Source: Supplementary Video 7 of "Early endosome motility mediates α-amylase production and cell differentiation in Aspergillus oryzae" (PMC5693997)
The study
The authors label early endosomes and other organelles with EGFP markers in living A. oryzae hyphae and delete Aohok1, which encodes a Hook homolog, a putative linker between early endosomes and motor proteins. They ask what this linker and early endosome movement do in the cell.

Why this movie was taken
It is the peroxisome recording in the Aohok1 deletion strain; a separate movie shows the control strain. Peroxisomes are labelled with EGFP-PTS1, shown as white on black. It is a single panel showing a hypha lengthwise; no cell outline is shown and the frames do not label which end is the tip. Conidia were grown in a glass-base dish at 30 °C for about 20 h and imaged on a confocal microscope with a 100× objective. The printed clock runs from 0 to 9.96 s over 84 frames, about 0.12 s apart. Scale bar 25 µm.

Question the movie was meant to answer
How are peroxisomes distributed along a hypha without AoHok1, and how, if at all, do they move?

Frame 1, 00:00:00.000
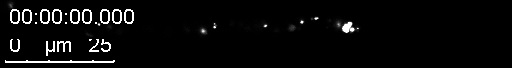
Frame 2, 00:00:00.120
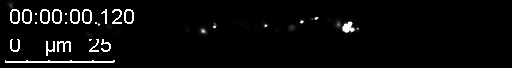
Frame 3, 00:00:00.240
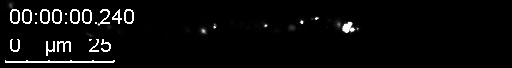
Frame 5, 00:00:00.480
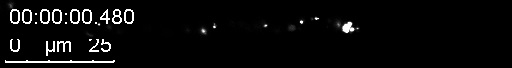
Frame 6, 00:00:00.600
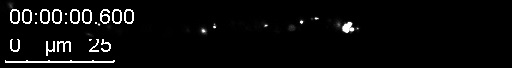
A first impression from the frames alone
Peroxisomes are concentrated at one end, although nothing is seen travelling there. Seen: a saturated lobed cluster about 3 µm across holds most of the label at one end. About seven sharp puncta lie over nearly 60 µm behind it, and the layout is the same at 0 and 9.96 s with no punctum arriving or leaving. Established: in A. nidulans and Ustilago, losing Hook-dependent early endosome movement leaves peroxisomes gathered at the tip. Inference: the pattern is a slow, polarised end state, not a simple failure to spread, so some forward bias that does not need AoHok1 probably remains. It could be kinesin-3, actin and myosin-5 drift, or retention at the tip. The 10 s record cannot show how the cluster formed.

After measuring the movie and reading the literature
Peroxisomes pile up, still, at hyphal tip
In one filmed hypha of a mould lacking the adaptor that lets endosomes move, most of the peroxisome signal sits in an almost motionless clump at the tip, as the source paper already reports; how the clump formed is not tested there, and cannot be seen in 10 seconds.

In fungal hyphae, early endosomes run both ways along microtubules, and peroxisomes ride on them or are stirred by their passage. This movie shows peroxisomes in one A. oryzae hypha lacking AoHok1, which is needed for endosome movement. What made the pattern is not tested in this movie or, as far as I found, in this paper.

The observation holds for that hypha. A lobed cluster 2.7 by 2.5 µm carries 56% of the displayed signal outside the text. The last 5 µm hold 59% of the last 45 µm, or 45-61% depending on where the tip is placed; the control hypha holds 0.7-12.5%. Clipped bright pixels understate the cluster, and a black-clipped background may overstate it. Tracked spots behind it shift by at most 0.41 µm along the axis in 10 s. No track of 12 ranges over 1 µm, against 7 of 21 in the control peroxisome movie. Small wobbles and one faint spot brightening near the cluster are the exceptions.

The tip is confirmed by the paper: spot spacings in Fig 4C match the movie, so it is the same hypha, and its DIC outline ends around the cluster. This also means that figure is not a second example. The text, Fig 4D and the video legend all report the apical, immobile cluster.

The interpretation is only partly supported. Polarised accumulation is seen; slow build-up and a remaining forward bias are inferred. The drift test came out empty: the mean slope was 10 nm/s away from the tip, not significant, and drift of 20 nm/s or less was undetectable. Drift estimated in Ustilago is 0.44 nm/s, about 4 nm here. There, photoactivated peroxisomes relocated to the tip, and clustering needed F-actin and myosin-5, perhaps through a flow of secretory cargo. The source paper cites the same explanation.

Two points weaken that transfer. In the A. oryzae deletion strain, secretory vesicles are less focused at the apex (Fig 5, n=10). Endosomes also clump at the tip, so tethering is possible, although A. nidulans lacking PxdA accumulates peroxisomes at the tip with normal endosomes. Kinesin-3 is an unlikely driver, since deleting it also causes clustering in Ustilago.

The finding is real, but it is the paper's own stated result and matches a known pattern. An actin or myosin test in A. oryzae would decide the mechanism.

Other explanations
1) Retention or tethering at the tip, for example to clustered endosomes: about 18%. For: endosomes also cluster apically in the deletion strain. Against: different hyphae, no two-colour image; in A. nidulans, pxdA deletion gathers peroxisomes at the tip without affecting endosome motility or distribution, so an endosome clump is not required there.
2) Peroxisomes formed or brightened at the tip and not carried back: about 10%. For: nothing is seen leaving in 10 s. Against: photoactivation in Ustilago shows existing peroxisomes relocate; untested in A. oryzae.
3) Kinesin-3 carrying peroxisomes forward without Hook: about 4%. Against: kin3 deletion itself causes clustering in Ustilago and 0 of 12 tracks run here.
4) Choice of hypha, focus or display scaling: about 3%. For: one hypha, black-clipped background. Against: DIC shows a true tip, the control differs under every tip choice tried, and the paper states it as a general result.

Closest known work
PMC5693997 (source, opened by passages): the same result from the same movie, with myosin drift cited as the explanation; nothing new remains. PMC4895713 (opened by passages): nearest other paper; same clustering in Ustilago hok1 and kin3 mutants, plus photoactivation, latrunculin, myo5 and a 0.44 nm/s drift estimate; differs in species and in testing mechanism. PMC5176036 (opened): review; says the active-diffusion mechanism was then described only in Ustilago. PMC9882315 (opened by passages): A. nidulans pxdA and hookA deletions, tip accumulation of peroxisomes or Woronin bodies. PMC12991151 (opened by passages): A. nidulans hookA, pxdA and acbdA deletions, peroxisome line scans, more than 70 hyphae per strain.

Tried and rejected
Tipward creep of subapical puncta: none resolved; injected-drift test shows a floor of 20-50 nm/s. Puncta joining or leaving the cluster: only short wobble and a faint spot brightening near frame 41. Growth of the cluster: its share fell from 0.567 to 0.542, but clipping makes this uninterpretable. A first apical-fraction comparison used poor tip positions for the other movies, replaced by a check and the tip-sensitivity test in a check. Withdrawn: my earlier remark that Fig 4C excludes the leftmost spot (it lies outside that panel), calling the cluster fraction a strict lower bound, and a single 1% figure for the control. Repeated frames: none.

